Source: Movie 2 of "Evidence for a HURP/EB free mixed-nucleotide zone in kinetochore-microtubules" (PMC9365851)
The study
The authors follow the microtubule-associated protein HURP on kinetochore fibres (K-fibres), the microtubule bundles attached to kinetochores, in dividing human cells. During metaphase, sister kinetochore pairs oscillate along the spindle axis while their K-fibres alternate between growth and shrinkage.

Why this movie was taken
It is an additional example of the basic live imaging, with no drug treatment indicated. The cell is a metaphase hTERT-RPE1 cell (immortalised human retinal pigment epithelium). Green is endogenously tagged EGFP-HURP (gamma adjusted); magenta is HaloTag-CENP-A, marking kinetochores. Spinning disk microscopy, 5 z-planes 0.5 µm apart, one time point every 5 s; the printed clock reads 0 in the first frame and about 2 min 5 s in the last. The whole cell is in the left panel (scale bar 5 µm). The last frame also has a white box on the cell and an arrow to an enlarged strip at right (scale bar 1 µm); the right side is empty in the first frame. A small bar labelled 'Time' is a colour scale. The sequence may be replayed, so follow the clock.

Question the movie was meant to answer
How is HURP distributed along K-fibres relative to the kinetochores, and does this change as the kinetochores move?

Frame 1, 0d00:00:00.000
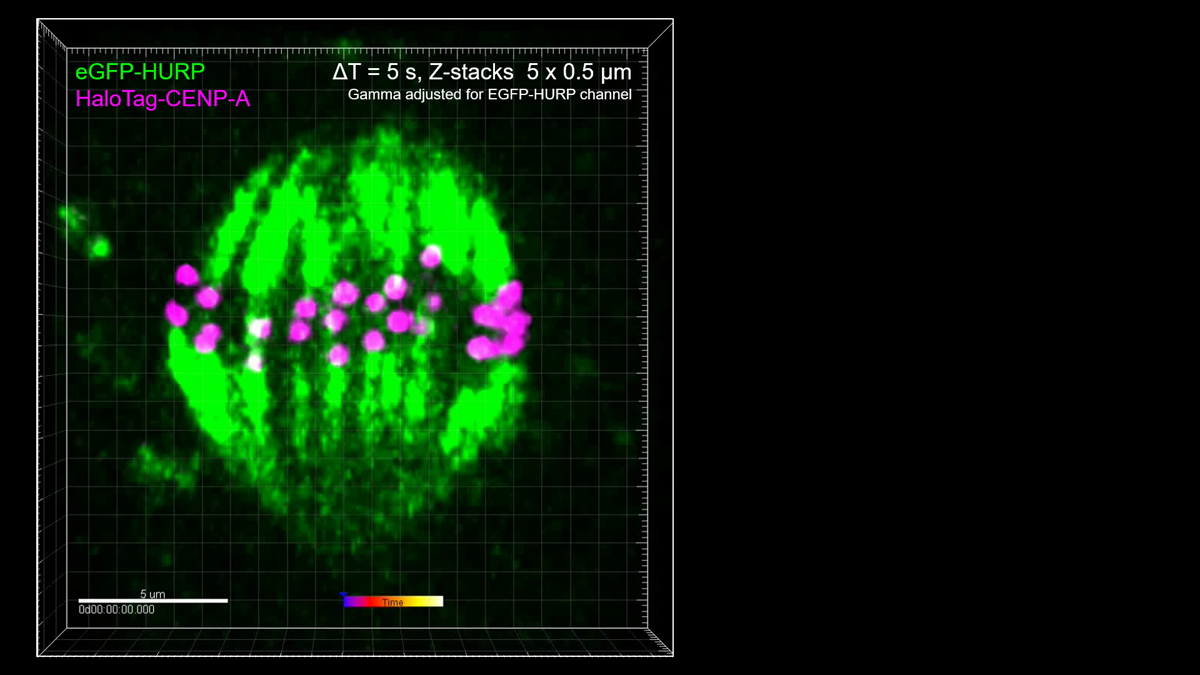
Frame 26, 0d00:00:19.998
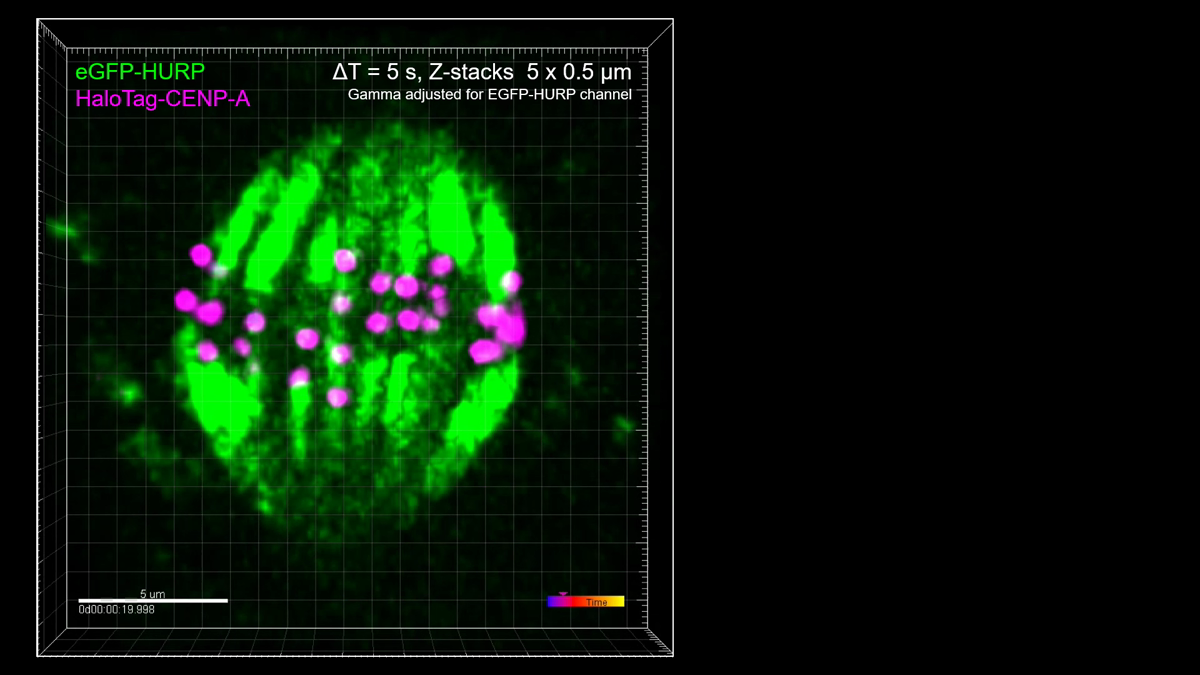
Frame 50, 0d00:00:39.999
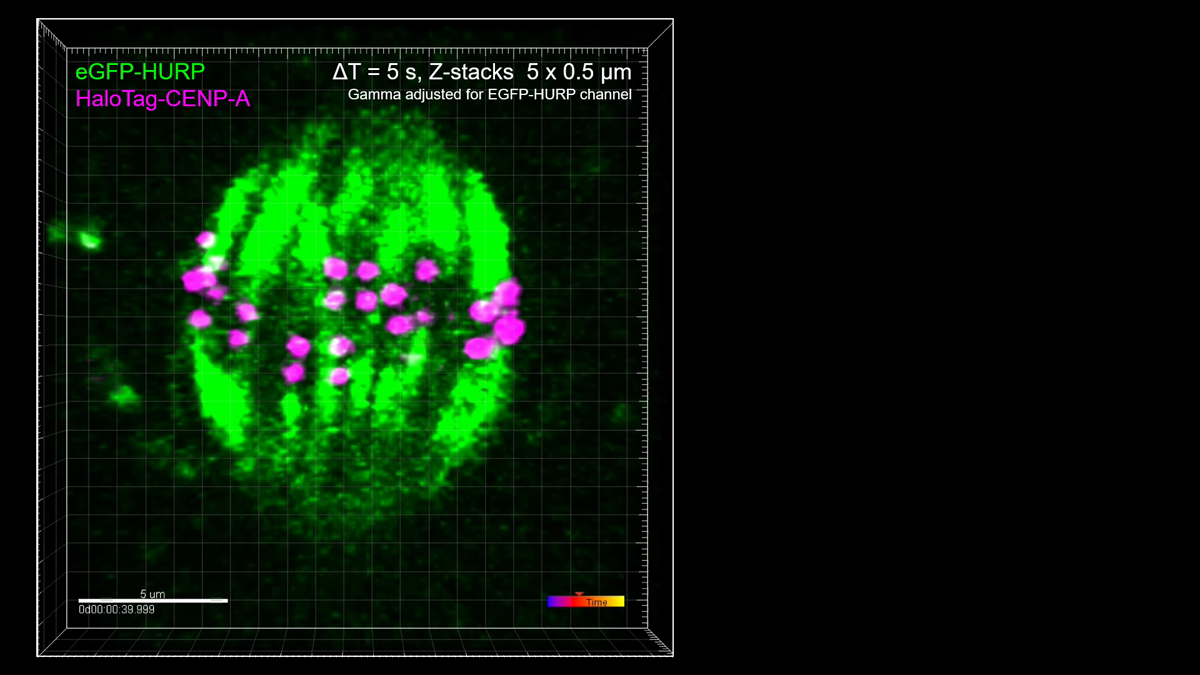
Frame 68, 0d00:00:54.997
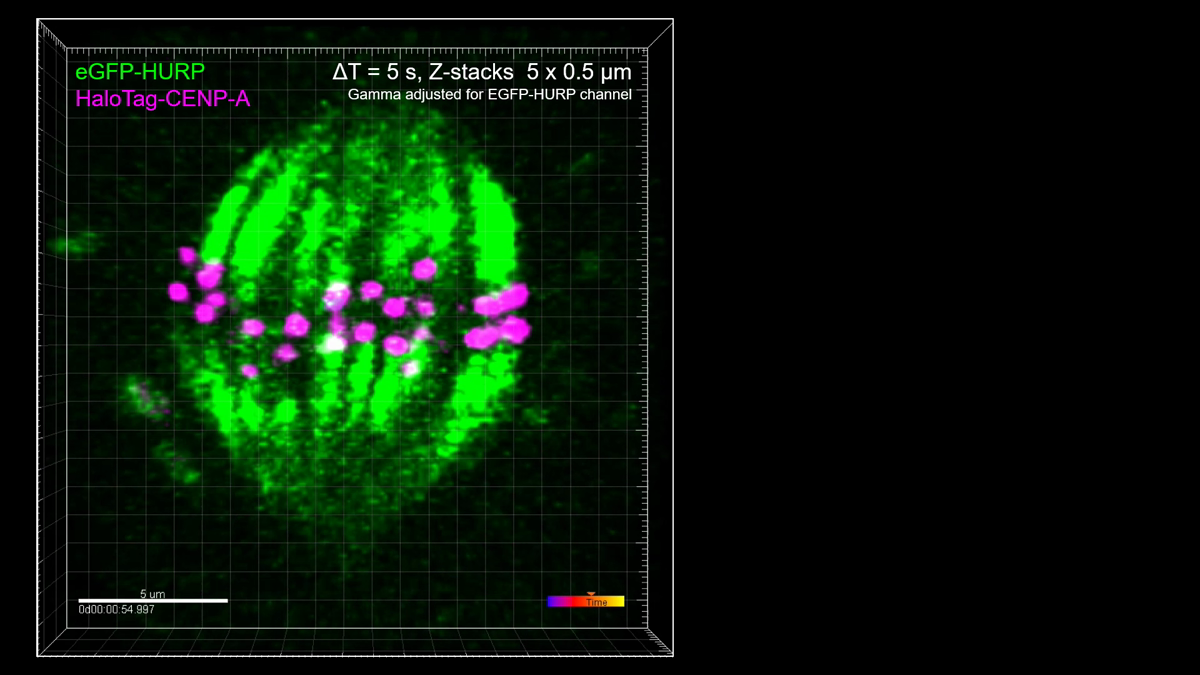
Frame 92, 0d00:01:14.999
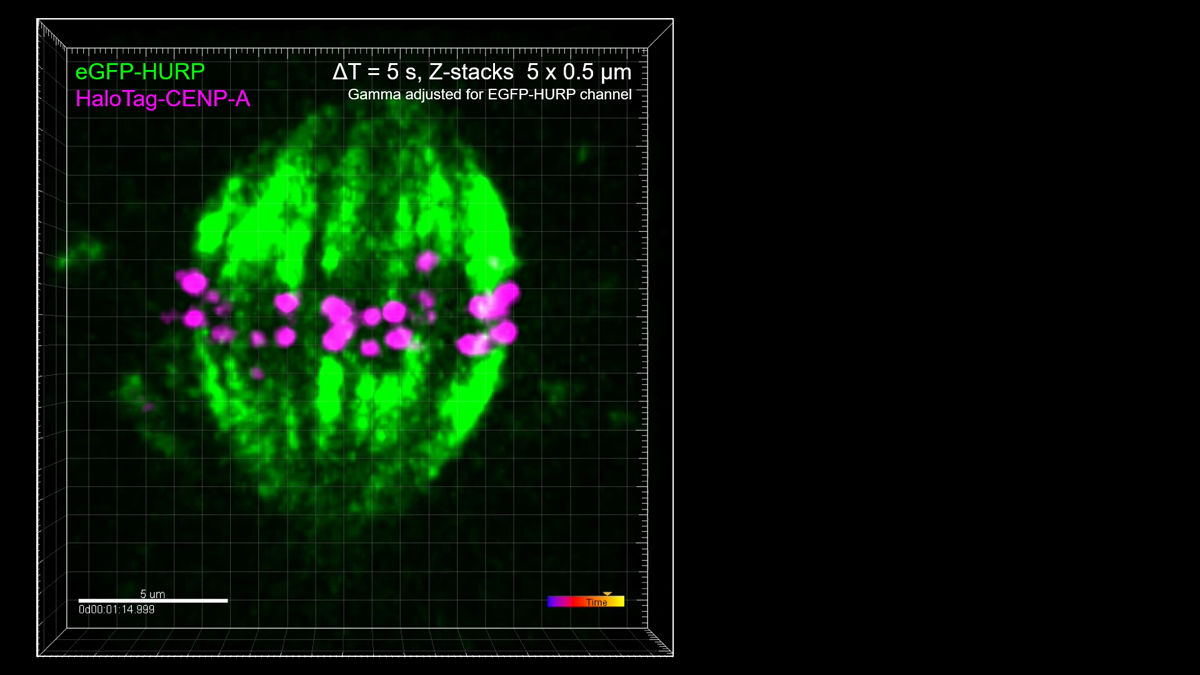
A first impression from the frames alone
Neighbouring pairs oscillate nearly in phase, with the neighbour turning about 10 s earlier at both lower-pole reversals. Seen: the boxed pair's lower sister and the lower kinetochore of the adjacent central column both travel toward the lower pole from 0 s, both return by 55 s, and both go down again from about 80-85 s. The neighbour reaches its lowest point near 20 s and again near 95-100 s. The boxed pair's lowest points come near 30 s and 110 s. The notes stressed independent movement from other pairs, but this nearest neighbour looks correlated with a repeated lag. Established: correlated movement of nearby sister pairs has been described in human cells. Inference: coupling through chromosome contact or shared/bridging microtubules could pass a reversal from one pair to the next. Only two reversals are recorded, and the neighbour's identity through the 55-80 s crowding is uncertain.

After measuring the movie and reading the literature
Two neighbouring chromosomes swing together for two runs
Two chromosome pairs lying side by side in one dividing cell moved the same way twice, one turning back roughly 5 to 10 seconds before the other, but other near neighbours moved oppositely and measurements in this and four other cells found no general neighbour coupling, so coincidence is the likeliest reading.

First, what could not be tested: whether the same neighbour would lead over many cycles, and whether cutting a link would abolish the lag. The movie records two lower-pole reversals in one cell, and the neighbour's identity is uncertain between them.

During metaphase each sister kinetochore pair swings along the spindle as its two K-fibres exchange growth and shrinkage. The reader noticed that the boxed pair and the one beside it swing together, the neighbour turning first. Tracking CENP-A spots through the 26 time points confirms both shared downward runs. Fitted turning points put the neighbour ahead by about 6 s at the first reversal and about 7-10 s at the second, one to two frames. Pair-centre velocities correlate at 0.87, n=16. From 50 to 90 s two pairs overlap; preserved spot sizes favour continuity without proving it.

Coupling is not supported as the cause. Of six hand-tracked combinations within 1.5 µm, three move in opposite senses; two are strongly in phase, including this one, and one is weak. Agreement of 0.78 also occurs between pairs 6 µm apart. Pooled kinetochores 0.8-1.5 µm apart show no positive correlation in any of five cells, while sister-like pairs are detected in all five. Automatic pair tracks give 0 of 22 near combinations reaching 0.7, against 3 of 66 far ones, though that tracker missed the present case. Positive raw values in two other cells came from spindle rotation.

Independent oscillators with similar periods reach 0.87 in 3-8% of draws, and in 8-22% when the best of three neighbours is chosen. Against this, the unshifted correlation is the highest of 25 circular shifts, and a noisier null was far stricter. Projection can also hide weak or selective coupling. I therefore put coincidence at about 70% and local coupling at about 22%.

The source paper treats pairs one at a time, by kymograph, autocorrelation and HURP profile; in the text and figures examined there is nothing about timing between neighbours. Correlated neighbour motion is nevertheless already in print: PMC12935310, which I opened, states it and cites Vladimirou et al. 2013, which I could not. Within each pair, the lower sister turning first at the first reversal matches the known leading-sister pattern.

Seen: two shared runs with a short lag in one pair-of-pairs. Untested: any causal handover. At most this is a single weak example of a published phenomenon, and the lag should not be pursued from this movie.

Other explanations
1. Selective local mechanical coupling (crosslinked K-fibres or chromosome contact). For: r=0.87 with the same leader at both turns, and 2 of 6 near pairs-of-pairs strongly in phase. Against: 3 of 6 negative, no pooled neighbour correlation in 5 of 5 cells, 0 of 22 automatic near pairs-of-pairs at r of 0.7 or more against 3 of 66 far. Pooling in projection can miss weak coupling, and detrending pushes correlations slightly negative. The decisive tests, many cycles in full volumes and laser cutting, cannot be run here. About 22%.

2. Whole-spindle drift or rotation. For: in Movies 3 and 5 DMSO, raw 0.8-1.5 µm correlations of 0.35 and 0.18 fall to -0.03 and 0.00 once rotation is removed. Against, here: other pairs move oppositely at the same time, and mean kinetochore height varies only about 13 px, 0.4 µm. Under 3%.

3. A different pair made the second run. For: overlap at 50-90 s. Against: spot size order preserved. About 20-25%, overlapping with the other readings; it would leave only one shared reversal.

4. The apparent lead reflects only which sister turns first. In both pairs the lower (leading) sister turns about 5 s before its partner at the first reversal; leading sister first is the published majority, 79% (PMC4664287). Against: the lag survives in pair centres. Under 3% as the sole cause.

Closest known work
Nearest opened: PMC12935310 (passages read; RPE1 lattice light-sheet tracking, 2026). It states that dynamics of neighbouring non-sister kinetochores are correlated, hypothesised to arise from K-fibre crosslinking, citing Vladimirou et al. 2013 Dev Cell 'Nonautonomous movement of chromosomes in mitosis' and Elting et al. 2017; it also proposes that variability avoids oscillator synchrony. Same: correlated neighbour motion. Left as new here: only one 5-10 s lag in one pair-of-pairs, two reversals, not established as more than coincidence. Vladimirou 2013 was not found in the open corpus and was not read.
PMC4664287 (passages read): switch order between sisters, leading sister first in 79%; not between neighbouring pairs.
PMC7117910 (opening only): pulling on K-fibres shows sister, but not neighbour, K-fibres remain tightly coupled.
PMC4728446 (opening only): bridging fibres link sister K-fibres; different question.

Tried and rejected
Four-disc fitting of the crowded column was ambiguous at 50-85 s; those points were left out. Raw neighbour correlations in Movies 3 and 5 DMSO came from spindle rotation. Best-lag correlations (up to 0.96 at -30 s) were discarded as expected from two short periodic traces. The spindle-outline drift from green had display-frame-limited bounds and was not used for pole motion. An earlier wording that all four other tracked pairs were equally near neighbours was wrong: two lie 3.3-3.5 µm and one 2.4 µm from the box; distances are now given. The pair to the box's left (1.7 µm) gave r=0.04, n=9. The pair beyond it gave r=0.88 with it at 1.9 µm, but on n=9.

